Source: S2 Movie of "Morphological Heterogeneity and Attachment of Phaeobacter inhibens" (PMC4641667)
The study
The authors describe the cell shapes and sizes found in cultures of the marine bacterium Phaeobacter inhibens (a Roseobacter), its multicellular star-like groups called rosettes, in which cells are joined by their poles at a common centre, and its attachment to surfaces.

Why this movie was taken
Rosettes could in principle arise either from cells that divide and remain attached, or from separate cells that meet and stick. This is one of three similar movies (S1 to S3) that follow individual cells over time. Strain DSM17395, with no treatment described, was spotted on an agar pad made with nutrient-rich 1/2YTSS medium and inverted onto a glass-bottom dish in a room heated to 30°C. Single panel, phase contrast only (cells dark on grey), no fluorescent marker; 100x objective. The methods state one image every 10 min for four hours; the file has 24 frames. No clock or scale bar is visible in the frames examined, and the pixel size is not given.

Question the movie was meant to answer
As a single cell is followed over time on the pad, does it divide, and how are any resulting cells arranged relative to one another; is a rosette formed or not?

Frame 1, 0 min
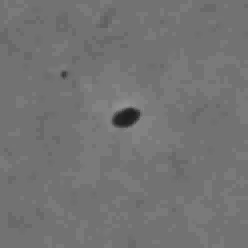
A single Phaeobacter inhibens cell sits alone on a nutrient agar pad before any visible division. It is a short, plump ovoid, about 1.7 times as long as wide, with no visible constriction that would mark a division site. Shape alone does not fix its stage in the division cycle, because this species is naturally a short ovoid rod (PMC4062626). Its dense cytoplasm supplies the phase contrast, which cannot show whether it is replicating its chromosome or whether its two poles differ chemically.

This marine alphaproteobacterium can swim with a polar flagellum, forms star-shaped groups in culture (PMC4062626) and can stick to surfaces. In the related Caulobacter and Agrobacterium, a polysaccharide adhesin is placed at one pole, and in Agrobacterium raising its production increases rosettes (PMC4018554); a similar polar adhesin probably acts here. On rich medium at 30°C the cell should take up nutrients, elongate, build a septum and split, giving each daughter one old pole and one new pole made at the septum.

The pad keeps cells largely in place, so the experiment isolates division from encounters between swimmers. No other clear cell lies nearby, so later cells arising here would most likely be its descendants. If division alone built rosettes, those descendants should stay joined by their poles and radiate from a shared centre. So far there is one cell and no rosette.

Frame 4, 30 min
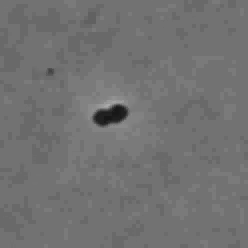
The cell has grown and begun to divide near its middle. It lengthens by roughly a quarter over the half hour while its width changes little. A faint waist appears by 20 min and by 30 min narrows to about 80% of the lobe width, leaving two lobes joined by a broad, dense bridge. The lobes are modestly unequal, the smaller having about four fifths the area of the larger, so the daughters will probably differ in size at birth. A cell that pinches within 20 min was probably already well advanced in its cycle when the movie began.

In most bacteria, a ring of the tubulin-like protein FtsZ directs wall synthesis inward at the division site, and that probably drives this waist. Phase contrast cannot show whether the cytoplasm is already partitioned.

The pair arises from one continuous cell, not from an encounter. The cell and a nearby speck shift together, so this is stage drift and not swimming. The lobes lie end to end, joined where the new poles should form. This is an ordinary division intermediate, not a rosette.

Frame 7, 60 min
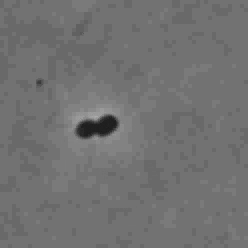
Each half of the dividing cell keeps growing while the two remain joined, so enlargement continues alongside late division. The pair lengthens steadily by about another fifth over 30 min, with little change in lobe width. At that pace its length would double in very roughly 1.5 to 2 h. The waist deepens to about 70% of the lobe width by 40 min and then holds there on both sides to 60 min, with no gap opening.

The outline therefore stops pinching well before the halves part. Wall growth could still be closing the septum inside a waist whose outer shape no longer changes, or the cytoplasms could already be separate, with wall or adhesive material holding the daughters together; phase contrast cannot distinguish these. The persistent join is not yet evidence of polar adhesion.

The larger lobe is already tilted about 10° from the line joining the two at 40 min, and by 60 min both are tilted, the larger by nearly 30° and the smaller by just over 10°, in the same sense. This may be the first hint that they are starting to slide past each other as they elongate against the pad. They still meet at the presumed new poles, with no rosette.

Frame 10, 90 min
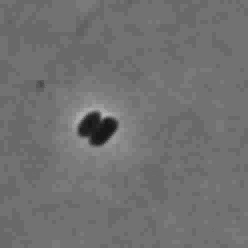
The daughters have probably separated at the septum and are now sliding past each other into a side-by-side pair. The fastest change comes between 60 and 70 min, when the smaller daughter swings by about 30° and the end-to-end lobes begin to overlap along their flanks; the larger daughter turns by much less. Both turn in the same sense, so the sisters shear past each other and do not fold shut like a hinge. By 90 min they lie nearly parallel but staggered, each roughly 30 to 40% longer than at 60 min, with no new waist. This supports the tentative sliding seen at 60 min.

A rigid, continuous septum would resist such movement, so most of the shared wall has probably been cut, although the dark contact could hide a small remaining link. Elongation against the pad's friction probably drives the slide, and surface attraction may keep the flanks together. In *E. coli* on agar, nearly all first daughters slide side by side in this way, and the substrate beneath them strongly affects it (PMC2818839).

If they slid as they appear to, their new poles now point in opposite directions. Sister cells thus stay together without keeping a pole-to-pole junction: a side-by-side pair, not the start of a rosette.

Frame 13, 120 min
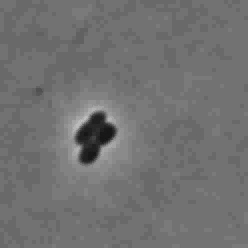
Both daughters have entered a second round of division, so the cluster is becoming a small clonal microcolony. Each elongates by roughly 35 to 45% over 30 min, and their combined area grows at a pace that would double it in a little over an hour; each then pinches near its middle. The larger sister, whose end projects farther past the other, shows a clear waist and slight bend by 110 min; the smaller sister shows one by 120 min. The founder's waist appeared at 20 to 30 min, so constrictions recur after about 80 to 100 min. The roughly 10 min lag fits the unequal split at the first division, with the larger daughter reaching division first, although ordinary variability could also explain it.

The four lobes are probably still two dividing cells, since no gap crosses either waist. A small paler spot where the inner flanks meet is probably a space left as the lobes round up.

The cross-like outline could suggest a rosette, but lobes meet end to end within each cell and flank to flank between sisters. Their poles do not converge on a common centre.

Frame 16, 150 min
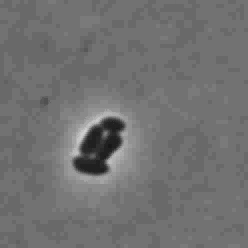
The second round of division has probably ended in four cells, and the two outer daughters have folded across the ends of the inner pair. The daughter from the earlier-constricting cell moves first, swinging sharply between 120 and 130 min. The other turns more gradually through 150 min, so the second division keeps its lag. All four continue to elongate.

Each outer cell seems to pivot near its septal junction, its old pole swinging toward the neighbouring lineage. Uneven cutting of the last shared wall could leave such a hinge, with growth pushing against pad friction and surface attraction drawing the cells into compact contact. The swing follows the visible waist by about 10 to 20 min, against 40 to 50 min in the first division; pushing by neighbours may hasten it.

Pale gaps remain at the junctions between cells. The outer cells lie side-on to the inner cells' ends, so four related, touching cells still make a microcolony and not a rosette.

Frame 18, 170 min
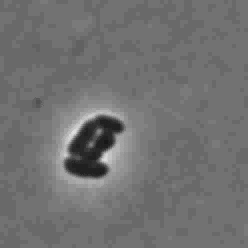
All four descendants keep growing in the interval after the second division, and one of them is probably starting the third. The easiest cell to measure, the larger outer one, lengthens steadily by a fifth to a quarter over 20 min with no waist. At that pace it would double in about 65 to 75 min, similar to the growth of the whole group, so crowding has not obviously slowed growth. One inner cell is the exception in outline: its outer flank is indented near mid-cell at 160 min, and by 170 min its inner flank narrows at the same place. Bending could contribute, but a two-sided narrowing favours early constriction, some 50 to 60 min after its parent's waist.

Growth otherwise mainly reshapes contacts. The pale space between the inner cells' flanks lengthens into a slit, while the gap between one inner cell and the larger outer cell narrows. The outer cells probably restrain the inner pair's ends, so elongation bows the flanks slightly apart while closing space at the ends; a small focus change could exaggerate the slit.

The swings seen earlier have largely settled, and the outer cells still cap the inner pair. The central slit lies between flanks, not at a shared polar hub, so this remains a compact microcolony, not a rosette.

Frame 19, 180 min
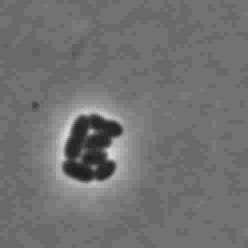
The microcolony is now in its third round of division, and two cells rearrange sharply within 10 min in different ways. The inner cell that was indented at 170 min has become two lobes lying almost flank to flank. Both lobes turned by about 35° in the same sense, so these halves slid past each other much as the founder's daughters did. The larger outer cell goes from a smooth outline to a deep notch and a bent, V-like pair; its halves turned in opposite senses, as if about a hinge at the septum. Its septum was probably already well advanced, and uneven splitting of the outer wall, helped by pushing from neighbours, may have let the halves hinge. The other two cells show only shallow waists or bends, so division is not fully synchronous.

These waists come roughly 50 to 70 min after the second-round ones, shorter than the 80 to 100 min of the previous round.

As the lobes turn, the central slit breaks into small pockets. These lie between flanks and division sites, not at a shared polar hub, so there is still no rosette.

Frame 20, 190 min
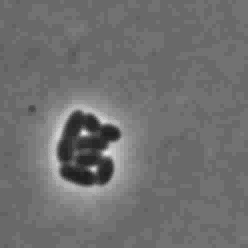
Third-round division has spread to the smaller outer cell, whose shallow waist at 180 min is now a deep notch between two offset lobes. Three of the four cells are now clearly lobed. The fourth, the inner cell along the colony's flank, lengthens further but shows only a slight bend or waist, so it still lags.

In the larger outer cell, one half swings by a further 40° or so while the other hardly turns, sharpening the V and widening the space inside it. This continued swing supports a hinge at the septum, turned as growth pushes against neighbours and pad friction. The dividing inner cell behaves differently: its two halves stay nearly parallel, flank to flank, and simply lengthen, as expected after a slide. Low contrast between them obscures any remaining link, so whether the last wall bridges are cut cannot be seen.

The pale pockets between lobes enlarge, probably because the halves turn faster than growth fills the gaps. The lobes border these spaces with flanks as well as ends, and no poles converge on a shared centre, so this remains a folded clonal microcolony, not a rosette.

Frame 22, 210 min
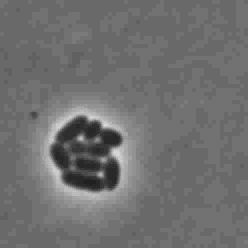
The last lagging cell has now divided, so the single founder has become what look like eight cells after three rounds. The flank cell that showed only a slight bend at 190 min folds sharply at its middle by 200 min. By 210 min a cleft marks the junction, and its halves lie at a wide angle around the colony edge. The shallow waist there was probably a septum already near completion, which then hinged under growth pressure as in the larger outer cell.

The smaller outer cell's halves also part: one turns its end inward and a second pale pocket opens between it and the inner cells. Most turning occurs before 200 min; the cells also elongate, the longest by roughly an eighth over the interval.

One inner cell looks paler and uneven along its length, with a slightly lighter stretch near its middle by 210 min. It may be beginning to constrict or be tilted out of focus by crowding; phase contrast cannot decide.

Six cells now wrap around two roughly parallel inner ones, with no common polar hub. Division and retained contact have produced a rounded microcolony, not a rosette.

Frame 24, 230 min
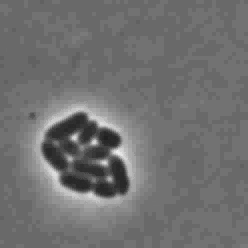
At least two descendants have entered a fourth round of division, giving about ten cell bodies. The long outer cell shows a waist by 220 min and a deep cleft with offset lobes by 230 min. The pale inner cell's halves separate visually and tilt apart, favouring constriction over defocus alone, though defocus may still contribute.

Within these two lineages, the waists come about 40 min after their parents' third-round waists. Each of the two was the larger half of its parent, so perhaps cells born long reach division size sooner. That cannot be the whole rule, because in the third round the small outer cell constricted before its larger inner sister. Three undivided outer cells lengthen by about a fifth to a quarter, while the plump ovoid from the smaller outer cell gains only about a tenth, so growth varies among descendants.

Growth and turning stretch the colony and open its pockets, yet no poles share a hub. In this final frame, one founder has made a folded microcolony, not a rosette. Division with retained contact was therefore insufficient here; rosettes may need polar adhesion between separate cells, which this confining pad does not test.

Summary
On nutrient-rich agar, a single *Phaeobacter inhibens* cell repeatedly elongates, constricts near its middle and divides, while its descendants stay in contact. The founder showed a waist by 20–30 min, dividing into modestly unequal halves (about 4:5 in area). The waist stopped deepening at about 40 min while the halves kept growing end to end until 60 min; they then slid into a staggered, side-by-side pair, most abruptly at 60–70 min. The larger daughter constricted at 110 min and the smaller at 120 min. By 150 min four cells formed a compact group, with the two outer cells folded across the ends of the inner pair. Third-round constrictions appeared from about 160–180 min and the last lagging cell folded by 200 min, giving what look like eight cells by 210 min. At 230 min about ten cell bodies were visible as a fourth round began. Total cell area rose about ninefold, an average doubling of roughly 70 min. Elongation against neighbours and pad friction probably drove the rearrangements, by sliding in some divisions and hinging at late septa in others; surface attraction may have kept the group together. Septum closure and adhesive molecules are not visible in phase contrast.

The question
Yes, the cell divides repeatedly, and no rosette forms. Its descendants begin end to end (30–60 min), slide side by side (90 min), then fold into a compact group (150 min) that grows into a microcolony with pale pockets (190–230 min). Cells meet flank to flank, end to flank and end to end, but their poles never converge on one centre. The two companion movies (S1, S3) end the same way, in folded microcolonies. For these founders on a pad, the answer is clear. For how rosettes form, it is only partial: division with retained contact was not sufficient here, but the pad limits swimming and encounters, so assembly from separate cells was not tested.

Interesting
1. Sisters rearrange in two ways, often within 10 min. The founder's daughters (60–70 min) and one inner cell's halves (170–180 min) turn in the same sense and slide flank to flank; the larger outer cell (170–180 min) and the flank cell (190–200 min) fold open at the division site. In S1 and S3 even the first division passes through a V-shaped fold. An uneven last wall link could act as a hinge and its complete cutting allow a slide, or neighbours could simply push. The movements are clear, their cause uncertain. Faster imaging with membrane and wall labels, on pads of different stiffness, could separate these.

2. Intervals between waists shorten, from 80–100 min to 50–70 and then about 40 min in the two lineages that reach a fourth round. Area growth speeds up far less, from a doubling of about 85 min at 30–60 min to 65–70 min afterward, so late cells may be dividing at smaller sizes or being born long. Confidence is low because late lineages are hard to trace and frames are 10 min apart. Tracking many founders with fluorescent FtsZ and a chromosome marker would test it.

3. Sisters differ. The larger of the first two daughters constricts about 10 min earlier, and both fourth-round dividers were larger halves at birth; but one small outer cell divided before its larger sister, and one of its daughters then lengthened only about a tenth in 20 min while other cells gained a fifth to a quarter. Size at birth, pole age, crowding or chance could contribute. I am moderately sure of the difference, not its cause. Pole-age tracking in isolated and crowded lineages would help.

